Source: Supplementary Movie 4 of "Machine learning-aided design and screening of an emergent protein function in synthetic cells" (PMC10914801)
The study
The authors use a machine-learning model to generate variants of the bacterial protein MinE, which works with MinD in the system that positions the division site, and test the variants computationally, in lipid droplets and in living Escherichia coli.

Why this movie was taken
It is part of the in vivo test of one generated variant, synMinEv25. The cells are E. coli strain HL1, which lacks minD and minE (ΔminDE), carrying a plasmid that encodes synMinEv25 and mGreenLantern-MinD, induced with IPTG. Green is mGreenLantern-MinD, so it reports where MinD is; no other marker is shown. Cells lie on an LB agarose pad at room temperature and are imaged by laser scanning confocal microscopy. Single panel, a zoomed-in view of several cells. Frames are 5 s apart; the printed clock (mm:ss) runs from 00:00 to 08:15. Scale bar 2 µm.

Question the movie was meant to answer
How is MinD distributed inside cells that have synMinEv25 in place of the natural MinE, and does this distribution change over time?

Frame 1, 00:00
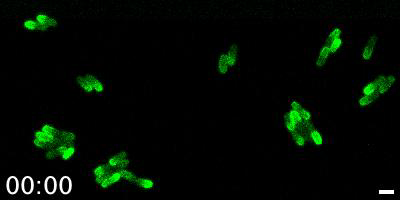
MinD is an ATPase that, bound to ATP, dimerizes and inserts a C-terminal amphipathic helix into the inner membrane, where it recruits more MinD. MinE binds this membrane MinD, stimulates ATP hydrolysis and sends MinD back to the cytoplasm, where it must exchange nucleotide before rebinding. In wild-type E. coli this cycle makes MinD oscillate from pole to pole, with reported periods of about 40–100 s depending on growth conditions (PMC11613459), so that MinC, which travels with MinD, blocks FtsZ assembly at the poles and leaves midcell free for division. These ΔminDE cells make mGreenLantern-MinD with synMinEv25 as their only MinE, so the movie tests whether a generated protein can drive that cycle.

MinD is already unevenly distributed in many cells: the isolated rod concentrates it at one end, and the outermost cell of the branched cluster does the same. Other cells show a brighter outline, as expected for membrane-bound MinD, or a dimmer, more even signal that is probably largely cytoplasmic. Neighbours also differ in overall brightness, perhaps through uneven plasmid expression or focus. One frame cannot separate an oscillation caught mid-cycle from a fixed polar cap or aggregate; for that, MinD must be seen leaving one end and gathering at the other.

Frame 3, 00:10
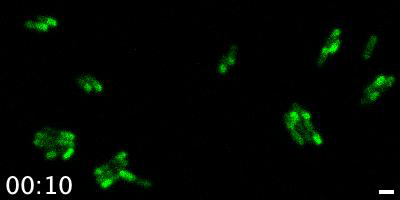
MinD is switching poles, so synMinEv25 can evidently release it from the membrane and let it reassemble elsewhere. In the outermost cell of the branched cluster, MinD leaves the distal end, is spread along the cell at 00:05, and gathers at the inner end by 00:10. The leftmost pair and the group at the far right also shift their MinD toward the opposite ends. This rules out a fixed polar cap or inert aggregate in these cells.

Underneath, synMinEv25 probably triggers ATP hydrolysis at the old pole; freed MinD diffuses through the cytoplasm, exchanges nucleotide and rebinds where little synMinEv25 remains. The isolated rod has lost its polar cap but not built a new one, consistent with a largely cytoplasmic phase. Elsewhere MinD stays put: a short oval body at the edge of the large left cluster, about as wide as a cell and 2 µm long, keeps its bright signal, and one cell of the small pair above that cluster keeps its lower cap. Each cell seems to run on its own timing. A return swing is still needed to show oscillation.

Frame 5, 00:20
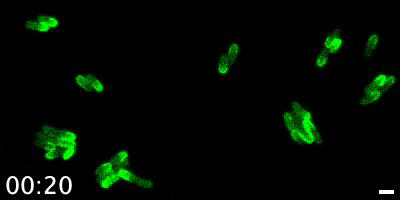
MinD caps are being taken apart and rebuilt at opposite ends in more cells, so synMinEv25 supports repeated membrane release and rebinding across much of this population. In the small pair above the large left cluster, one cell spreads its MinD at 00:15 and caps the opposite end by 00:20, while its neighbour keeps its cap: touching cells run out of phase, as expected if each has its own closed pool of MinD and synMinEv25. In the central pair, the upper cell moves MinD from the shared junction to its outer pole. The isolated rod, evenly filled at 00:10, now has a polar cap, supporting the cytoplasmic-phase reading.

Several caps show brighter rims, consistent with MinD assembling on the membrane. The outermost cell of the branched cluster still holds its inner-end cap, so cap dwell may outlast transfer; its return swing is still missing. Nearly all cells brighten together, probably through focus rather than MinD synthesis.

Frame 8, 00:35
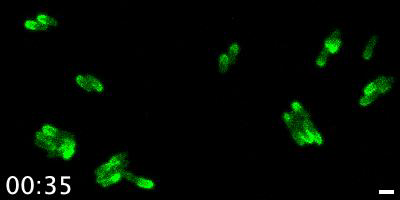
MinD is now oscillating pole to pole, because the return swing has arrived. In the outermost cell of the branched cluster, the inner-end cap shrinks at 00:25 as signal appears at the distal end, and by 00:30 MinD has gathered back there. It left this pole around 00:05, so it has been away for about 25 s; a full cycle must also include its stay at this end, which is not finished yet. Overlapping caps suggest MinD released by synMinEv25 rebinds the far pole before the old cap is fully dismantled.

The isolated rod also reverses, passing through a dim, even phase at 00:30 before capping its opposite end. Both cells of the leftmost pair shift MinD the same way, and the central pair's lower cell moves it to the junction while its partner keeps its outer cap.

Not every cell swings in these 15 s: the small pair above the large left cluster keeps its caps. One of the two switched poles at 00:20, so it may simply be dwelling; the other has held its lower cap from the start. The bright oval body at the cluster's edge is also unchanged. Those that hold may cycle more slowly, perhaps from a different MinD-to-synMinEv25 ratio, or contain static MinD.

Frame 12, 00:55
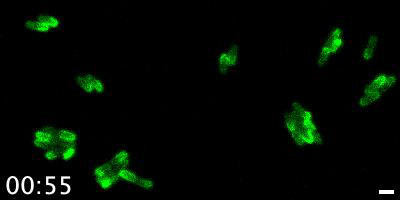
MinD keeps oscillating, and synMinEv25 appears to set a long hold followed by a quick transfer. In the outermost cell of the branched cluster, the distal cap persists until 00:50 while signal appears at the inner end, where most MinD sits by 00:55. MinD first left this pole around 00:05, so this cycle takes about 45–50 s. Probably synMinEv25 must build up on the cap before hydrolysis outpaces MinD rebinding.

The other two main lobes of that cluster also move MinD toward their outer ends. In the leftmost pair, the upper cell switches by 00:45–00:50 and the lower only at 00:55, again showing separate clocks. One cell of the small pair drops its cap at 00:40 and rebuilds at the other end, only 20 s after its last switch, so it cycles at least as fast as the others. Its partner still holds the same lower cap it had at the start, and the bright oval body at the large left cluster's edge is unchanged; in both, slow cycling and static MinD remain indistinguishable.

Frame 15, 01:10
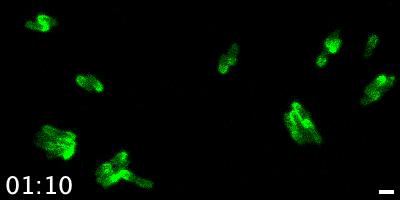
MinD oscillation continues, and several cells of the large left cluster now change poles within the same few seconds. Caps along the cluster's outer left side dim from 01:00 and are gone by 01:10, as signal spreads inward and strengthens toward the opposite side. Probably synMinEv25 catches up with MinD in each cell, and sisters with similar protein levels stay loosely in step. A coupled clock is unlikely, because Min proteins do not cross between separated cells. The bright oval body at this cluster's edge persists, so static MinD there remains possible.

The isolated rod passes through an even, dim phase at 01:00 before capping its other end at 01:05, again suggesting a cytoplasmic stage. One cell of the small pair returns MinD to its outer pole while its partner holds its cap, so that cell does oscillate. In the central pair, MinD leaves the junction for the lower cell's outer pole. The branched cluster's outermost cell still holds its inner cap, as expected for its long dwell.

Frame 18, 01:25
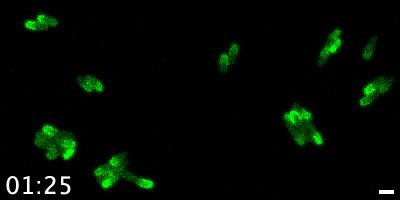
MinD in the outermost branched-cluster cell has swung back to its distal end, confirming that synMinEv25 sustains a regular cycle. Its inner cap and distal signal coexist at 01:15, but a compact distal cap dominates by 01:20 and holds at 01:25. Since MinD last gathered there at 00:30, the period is about 50 s, matching the estimate from departures. Disassembly at one pole therefore seems to feed assembly at the other, with one pass through the cytoplasm for nucleotide exchange.

Other cells run on their own clocks. The isolated rod goes from its 01:05 cap through a dim, even phase at 01:20 to weak enrichment at the opposite end. In the central pair, the lower cell returns MinD to the junction while its partner rebuilds an outer cap. In the large left cluster, the uppermost cell gathers MinD at its outer end, so the loose synchrony there is already breaking up. The bright oval body at its edge persists. In the small pair, one cell moves MinD back to its lower end by 01:25, while the other has kept its lower cap since the start, although that cap dims somewhat.

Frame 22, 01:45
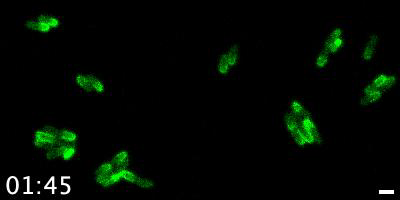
MinD keeps cycling on a fixed beat, which suggests the synMinEv25:MinD balance within a cell stays stable. In the outermost branched-cluster cell, the distal cap holds until 01:40, overlapping with rising inner signal, and MinD is mostly at the inner end by 01:45. It last gathered there at 00:55, so the period is again about 50 s.

Other cells make the same quick transfer. The leftmost pair reverses with the upper cell leading once more. The far-right group loses a cap that was still compact at 01:40, and MinD enriches toward its other end within 5 s. In the right-hand cluster, a lower outer cap dissolves from 01:35 while signal builds further inside. Extended bright outlines there and in the large left cluster probably mark MinD spreading along the side membrane from the pole.

The left cluster's bright oval body has now outlasted two 50 s periods while its neighbours rearranged, so static or aggregated MinD is more likely there, though a much slower cycle remains possible. One small-pair cell has also kept a single lower cap throughout, while its partner returns MinD to the upper end at 01:45.

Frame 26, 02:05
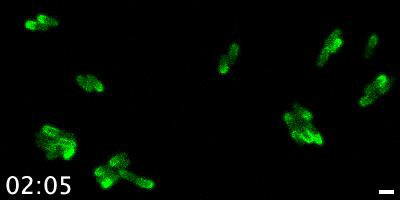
MinD in the outermost branched-cluster cell has swung back to its distal pole, so synMinEv25 treats the two ends as roughly equivalent. Its inner signal holds through 01:55, overlaps with new distal signal at 02:00, and gives way to a distal cap by 02:05. That is 45 s after the last distal arrival, making the period 45–50 s at this sampling. Half-cycles of 20–25 s in both directions suggest that neither pole retains MinD much longer.

Other lobes of that cluster also switch between 02:00 and 02:05. In the large left cluster, caps shrink by 01:55, and much of the cluster is more evenly filled at 02:00, probably with cytoplasmic MinD awaiting nucleotide exchange and rebinding. By 02:05 the uppermost cell shows a rimmed zone of MinD, as expected for renewed membrane assembly. The bright oval body at its edge still stays put, even as MinD enriches beside it.

The leftmost pair, isolated rod and far-right group reverse too, while one cell of the small pair loses its cap without a clear replacement and its partner still holds its own.

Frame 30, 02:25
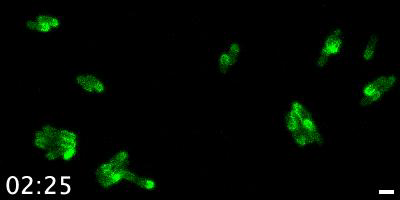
MinD caps are now being dismantled from their inner edge toward the pole, suggesting that synMinEv25 strips them where they face midcell. In the outermost branched-cluster cell, the distal cap is long and rimmed at 02:10, then retracts step by step to a small spot at the tip by 02:25. Natural MinE does this by concentrating in a ring at the cap's edge; synMinEv25 may do the same, but it is unlabelled here. MinD also appears near the inner junction by 02:20, though a neighbouring lobe emptying its outer pole probably contributes.

The far-right group holds two cells out of phase. One spreads its MinD at 02:10 and caps the opposite end by 02:15; its neighbour keeps its outer cap through 02:15 and loses it by 02:25. In the central pair's lower cell, signal outlines the whole cell at 02:15 before capping the junction, suggesting some MinD rebinds along the side membrane on the way. The large left cluster's bright oval body still persists.

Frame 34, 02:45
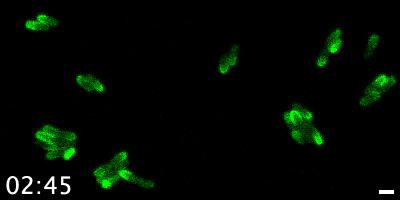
MinD builds long membrane zones that then shorten toward the pole, which strengthens the case that synMinEv25 erodes them from the midcell side. In the right-hand cluster, one roughly 5 µm cell lines its upper end and both side walls with MinD at 02:30–02:35, over about 2 µm, then draws the zone back modestly by 02:45. Probably MinD recruits more MinD along the membrane until synMinEv25-stimulated hydrolysis gains at the zone's inner edge; synMinEv25 itself remains unseen. Its lower-right neighbour loses an inner cap around 02:35 and rebuilds at its outer pole by 02:40.

The outermost branched-cluster cell empties its distal tip from 02:30, first showing MinD along its length, then an inner cap. Inner enrichment at about 02:35, against 01:45 before, keeps the period near 50 s. The far-right group, central pair's lower cell and leftmost pair's lower cell also switch ends, while the isolated rod again passes through a dim, even phase. The large left cluster's bright oval body persists, still favouring static MinD there, and one small-pair cell still holds its original cap.

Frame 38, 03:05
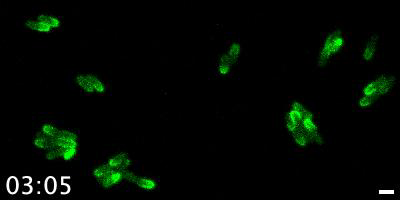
MinD transfer from pole to pole is now seen step by step, and the new cap starts as a long membrane zone. In the right-hand cluster's lower-right cell, the outer cap stays compact through 02:50 and shrinks at 02:55. At 03:00 MinD lines the inner end and side walls, fading toward the emptied pole, then condenses into an inner cap by 03:05. Rebinding probably starts where synMinEv25 is scarce, and MinD recruits more MinD faster than it is removed, until synMinEv25 wins at the zone's inner edge.

The outermost branched-cluster cell gains a distal cap by 02:55, 50 s after 02:05, so its beat holds. The isolated rod reverses through a dim, even phase, and one far-right cell moves its cap inward between 02:55 and 03:05 while its neighbour's lower cap stays. In the leftmost pair, the upper cell switches first again, with a lag of 5–15 s so far, as two similar but independent clocks would show. The large left cluster's bright oval body still persists.

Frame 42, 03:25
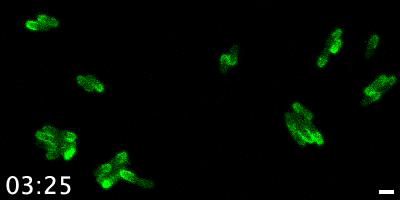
MinD collapses and rebuilds its caps within 5–10 s in several cells, after holding them longer, so synMinEv25 still gives a slow build-up followed by rapid release. In the right-hand cluster, the lower-right cell's inner cap holds through 03:15, then breaks up as MinD lines the outer end at 03:20. A neighbour loses its long, rimmed zone in the same 5 s, having held it for almost a minute, so that cell dwells far longer than its neighbour. The outer cap returns about 45 s after 02:40, so the lower-right cell probably has nearly the same period as the outermost branched-cluster cell, whose MinD returns to the inner end at 03:20 as a long zone and is compact by 03:25.

In the central pair, the lower cell shifts MinD to the junction by 03:15 and the upper follows by 03:20; facing caps here look like two independent clocks, not a shared pool. The isolated rod passes through its even phase at 03:20 before reversing. The large left cluster's neighbours keep switching around its persistent bright oval body.

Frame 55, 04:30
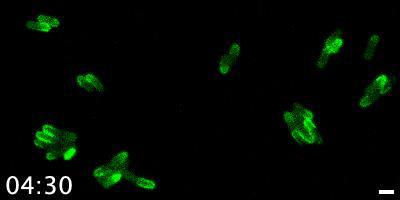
MinD suddenly changes poles in the small-pair cell that had held one cap for four minutes. Its lower cap is still bright at 04:00, both ends carry signal at 04:05, and by 04:10 MinD has moved to the upper end, where it stays through 04:30. Its shorter partner kept cycling about every 40 s meanwhile. So synMinEv25 can release this MinD; a long, variable hold ended by a fast jump resembles the stochastic pole switching known for natural Min proteins in short or overexpressing cells (PMC3854456). Whether that regime applies here is a guess, since the partner is shorter yet regular.

Most other cells repeat nearly the same pattern every 45 s or so. The outermost branched-cluster cell has an inner cap at 03:25 and 04:10 and a distal cap at 03:45 and 04:30. The central pair gathers MinD at its outer poles at 03:45 and 04:30, and the large left cluster sends it inward and back once. No crosstalk is needed for this.

One right-hand cluster cell is slower. Its long membrane zone lines the lower end from 03:20, the upper from about 03:55, and the lower again at 04:30, about 70 s per cycle, perhaps from less synMinEv25 per MinD; length alone does not explain it, since the outermost branched-cluster cell is as long. The left cluster's bright oval body still does not empty.

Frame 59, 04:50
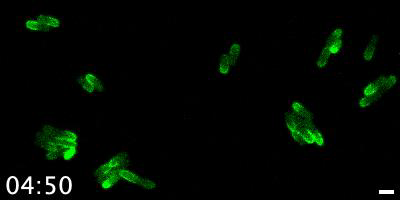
MinD makes another half-cycle here, and the outermost branched-cluster cell shows release and rebinding overlapping rather than happening all at once. Its rimmed distal cap of 04:30 shrinks toward the tip by 04:40, a long inner zone appears at 04:45 while the tip still holds MinD, and the inner zone dominates by 04:50, about 45 s after MinD last arrived there at 04:05. Probably freed MinD exchanges nucleotide during the shrinkage, and its growing ATP-bound pool seeds the far membrane where synMinEv25 is sparse. Models of the natural system rely on that same delay.

In the large left cluster, MinD leaves the outer caps cell by cell: the uppermost loses its cap by 04:35 and a neighbour keeps one to 04:40, which supports separate clocks. The leftmost pair sends MinD to both outer ends by 04:50. In the small pair, the regularly cycling cell moves its MinD to its lower end by 04:50, while the cell that jumped at 04:10 now holds its new upper cap. The left cluster's bright oval body still does not empty.

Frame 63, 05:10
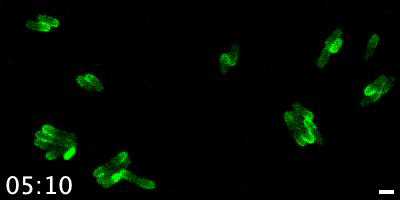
MinD leaves one side of the large left cluster and rebuilds on the other, in stages that fit separate synMinEv25 clocks. The uppermost cell and a small lower neighbour line their outer ends with MinD at 04:55–05:00, while the middle cells hold inner zones and switch only at 05:05. The uppermost cell's long rimmed zone then shortens to a cap by 05:10, again consistent with erosion from the midcell side. With neighbouring signal gone, the bright patch stands out as a separate oval body, about 2 µm long and 1.1 µm wide, lying across its neighbours. It is probably a short cell full of MinD rather than one pole of a longer cell. Its signal is at the display ceiling, so membrane-bound and aggregated MinD cannot be told apart.

The outermost branched-cluster cell shares its MinD between both ends at 05:10, 40 s after 04:30, so its next distal cap fits a period near 45 s. In the central pair the lower cell moves MinD to the junction before the upper. In the leftmost pair the lower cell now makes the upper's 04:50 move about 20 s late, near anti-phase, so the two clocks are drifting apart. In the small pair, one cell brings MinD to its upper end again by 05:10 on its usual 40 s beat, while its partner holds its upper cap.

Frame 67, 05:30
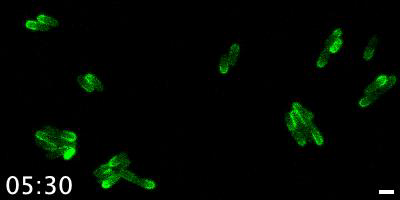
MinD's build-and-erode cycle now shows clearly in the right-hand cluster, again fitting removal by synMinEv25 from the midcell side. The lower-right cell's long inner zone at 05:15 becomes a compact cap by 05:20, shrinks to a spot at 05:25, and has vanished by 05:30 as MinD lines its outer end. Freed MinD probably exchanges nucleotide while the old cap shrinks, then rebinds where synMinEv25 is sparse.

In the far-right group, two touching cells build rimmed caps at opposite ends by 05:20, so neighbouring cells can pass MinD in opposite directions. The leftmost pair's upper cell switches by 05:20 and the lower by 05:25–05:30. The large left cluster sends MinD inward around its unchanged bright oval body. In the small pair, one cell returns MinD to its lower end by 05:30, while the other keeps the upper cap it has held since 04:10.

The outermost branched-cluster cell gathers MinD distally from 05:15 and shows a compact cap by 05:20, against 04:30 before, so its period remains 45–50 s.

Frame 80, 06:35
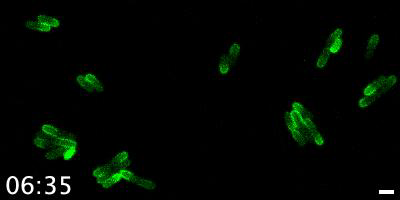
MinD completes more than one full cycle here, and at 45 s separation much of the population returns to nearly the same pattern, so synMinEv25 drives a sustained, undamped oscillation that presumably runs on steady ATP hydrolysis. The outermost branched-cluster cell has a distal cap at 05:30, an inner zone at 05:40–05:50, a rimmed distal zone at 06:00, a compact distal cap at 06:15 and an inner zone again from 06:25. The large left cluster's uppermost cell repeats on this schedule, while the leftmost pair cycles slightly faster and two far-right cells slightly slower, so neighbours meet at changing phases, as uncoupled clocks should.

The right-hand cluster again contains a slower cell. MinD lines its upper end at 05:40, leaves by 06:00 and returns by 06:35, 65–70 s after it last arrived there, perhaps because this cell has less synMinEv25 per MinD.

The small pair holds two behaviours side by side. One cell caps its upper end at 05:50–06:00, its lower end by 06:15 and its upper end again by 06:35, while its partner keeps MinD at its upper end throughout. The left cluster's bright oval body never empties, still favouring MinD outside the cycle there.

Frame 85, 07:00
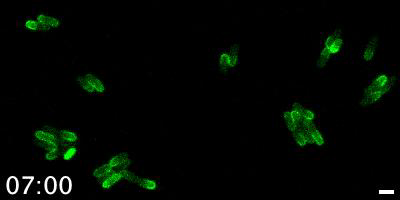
MinD in the holding cell of the small pair jumps back. Its upper cap, kept for almost three minutes, is still present at 06:55; by 07:00 that end is dim and MinD lies at the lower end. One 5 s frame separates the two states, so a rare, fast release by synMinEv25 again ends a long hold, while the partner keeps its roughly 40 s beat and also reaches its lower end. This second jump makes irregular pole switching a better description of this cell than slow oscillation.

MinD passes in opposite directions through neighbouring cells of the large left cluster. The uppermost cell's outer cap shrinks from 06:40 to 06:45, and by 06:50 most of the cluster is dim and even, probably cytoplasmic MinD exchanging nucleotide. From 06:55 MinD lines that cell's inner end, while the middle cell builds its zone at the outer side. By 07:00 the bright oval body stands alone and unchanged, again looking outside the synMinEv25 cycle.

Elsewhere the beat holds. The outermost branched-cluster cell rebuilds its distal cap by 06:45 and keeps it to 07:00. In the right-hand cluster's lower-right cell, MinD forms an inner zone at 06:40 and is back at the outer end at 07:00, a half-cycle of about 20 s. Both central-pair cells bring MinD to the junction by 06:50.

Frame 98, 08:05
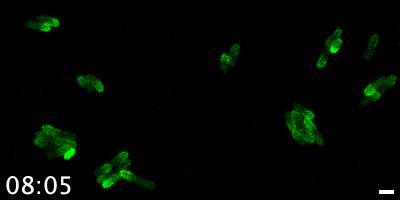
MinD in two touching cells of the far-right group drifts out of step, which points to a separate synMinEv25 clock in each cell. Both hold rimmed caps at their lower ends at 07:20–07:30. By 07:45 one has rebuilt its upper cap while its neighbour keeps the lower one until at least then, losing it by 07:55. At 08:05 the first is back in its 07:20 state, but the neighbour has MinD toward its inner end. The slower cell perhaps has less synMinEv25 per MinD, so release takes longer.

Elsewhere the beat stays near 45 s: the outermost branched-cluster cell returns MinD to its inner end at 07:10 and 07:55, and the large left cluster nearly repeats its pattern around the unmoving bright oval body. In the small pair, one cell keeps cycling while the other holds the lower cap it took at 07:00. Total fluorescence is down by more than a third since the start, probably through bleaching, yet the contrast between poles has not weakened, so synMinEv25 still sustains oscillation without visible damping. Sweeping MinD between poles should lower its average at midcell, but division placement is not tested here.

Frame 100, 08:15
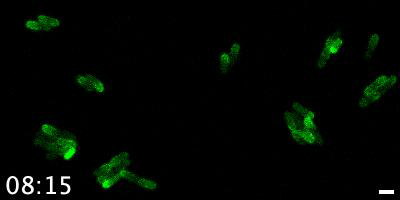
MinD is still mid-transfer in many cells as the movie ends, so synMinEv25 keeps releasing it after eight minutes. In the outermost branched-cluster cell, the inner zone holds at 08:05, signal rises along the cell at 08:10, and a distal cap forms by 08:15 while some inner MinD remains, 20 s after the last inner gathering.

In the far-right group, a rimmed cap lasts through 08:10 and then spreads along its cell within 5 s, as the touching neighbour gains MinD at its outer end. The isolated rod goes from even to capped, and the leftmost pair's lower cell moves MinD from the junction outward. In the large left cluster, the uppermost cell tightens its outer cap as its neighbour loses one. One small-pair cell still holds its lower cap. The bright oval body never emptied, so it is probably a short, non-cycling cell or one filled with aggregated MinD.

MinD thus oscillates between poles in most cells, mostly every 40–55 s, with at least one slower cell. Crediting synMinEv25 rests on the ΔminDE background; a control without it is not shown here.

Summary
MinD binds the inner membrane as an ATP-bound dimer and recruits more MinD. synMinEv25 presumably triggers ATP hydrolysis and sends MinD back to the cytoplasm, where it exchanges nucleotide and rebinds at the other pole. At 00:00 MinD was unevenly distributed. By 00:10 it had left one pole and gathered at the opposite end in several cells, and by 00:30 it had returned in the outermost branched-cluster cell. From then on most cells cycled every 40–55 s (that cell about every 46 s), with transfers often completed in 5–10 s. MinD commonly lined the end and side walls as a long zone, then drew back to a compact polar cap (02:10–02:25 and 05:15–05:30). Some cells passed through a dim, even phase, probably cytoplasmic MinD. Touching cells ran on separate clocks, and some drifted apart (07:20–08:05). One right-hand cluster cell took about 65–95 s per cycle. One cell of the small pair did not cycle regularly: it held MinD at one pole until 04:00, jumped by 04:10, and jumped back between 06:55 and 07:00. One bright oval body in the large left cluster never emptied. Oscillation continued to 08:15 without visible damping, although total fluorescence fell by more than a third, probably through bleaching.

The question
The movie clearly answers that MinD's distribution is polar and changes over time: in most cells MinD alternates between opposite ends, typically every 40–55 s. The outermost branched-cluster cell shows this best, with MinD at the distal end at 00:00, the inner end at 01:10 and 02:45, and the distal end again at 05:20 and 06:45. The intermediate frames show the repeated returns, notably 00:10–00:55 and 03:25–04:30. The irregular small-pair cell and the bright oval body are the exceptions. The movie only partly shows that synMinEv25 causes the oscillation: the ΔminDE background supports this, but no strain without synMinEv25 appears here. In the paper's own control movie (Supplementary Movie 7), cells with natural MinE oscillate with a similar period, around 40 s, so the timing looks close to natural. Correct division placement is not tested.

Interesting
MinD zones shorten toward the pole, suggesting that synMinEv25 removes MinD mainly at the midcell-facing edge, as natural MinE's ring does. I am confident of the shortening, but the mechanism is a guess. Two-colour imaging with labelled synMinEv25 could show whether it gathers there.

One small-pair cell holds MinD at one pole for about three to four minutes and then switches within 5–10 s, while its touching, slightly shorter partner cycles about every 42 s. Natural Min proteins switch poles stochastically in short cells when overexpressed, with switches much shorter than holds (PMC3854456). I am confident of the two jumps, but two events cannot establish randomness, and length alone cannot explain the pair. Longer movies with MinD and synMinEv25 levels measured per cell would test it. Period also varies between cells of similar length: two cells about 5 µm long take about 46 and 77 s. The protein ratio is therefore a better guess than length.

The bright oval in the left cluster, about 2 × 1.1 µm, lies across its neighbours and is probably a separate short cell whose MinD does not cycle, or one filled with aggregate. I am sure it persists, but its signal reaches the display ceiling, so internal movement or a membrane rim could be hidden. Imaging it at lower gain, photobleaching it and adding a membrane stain would distinguish these.

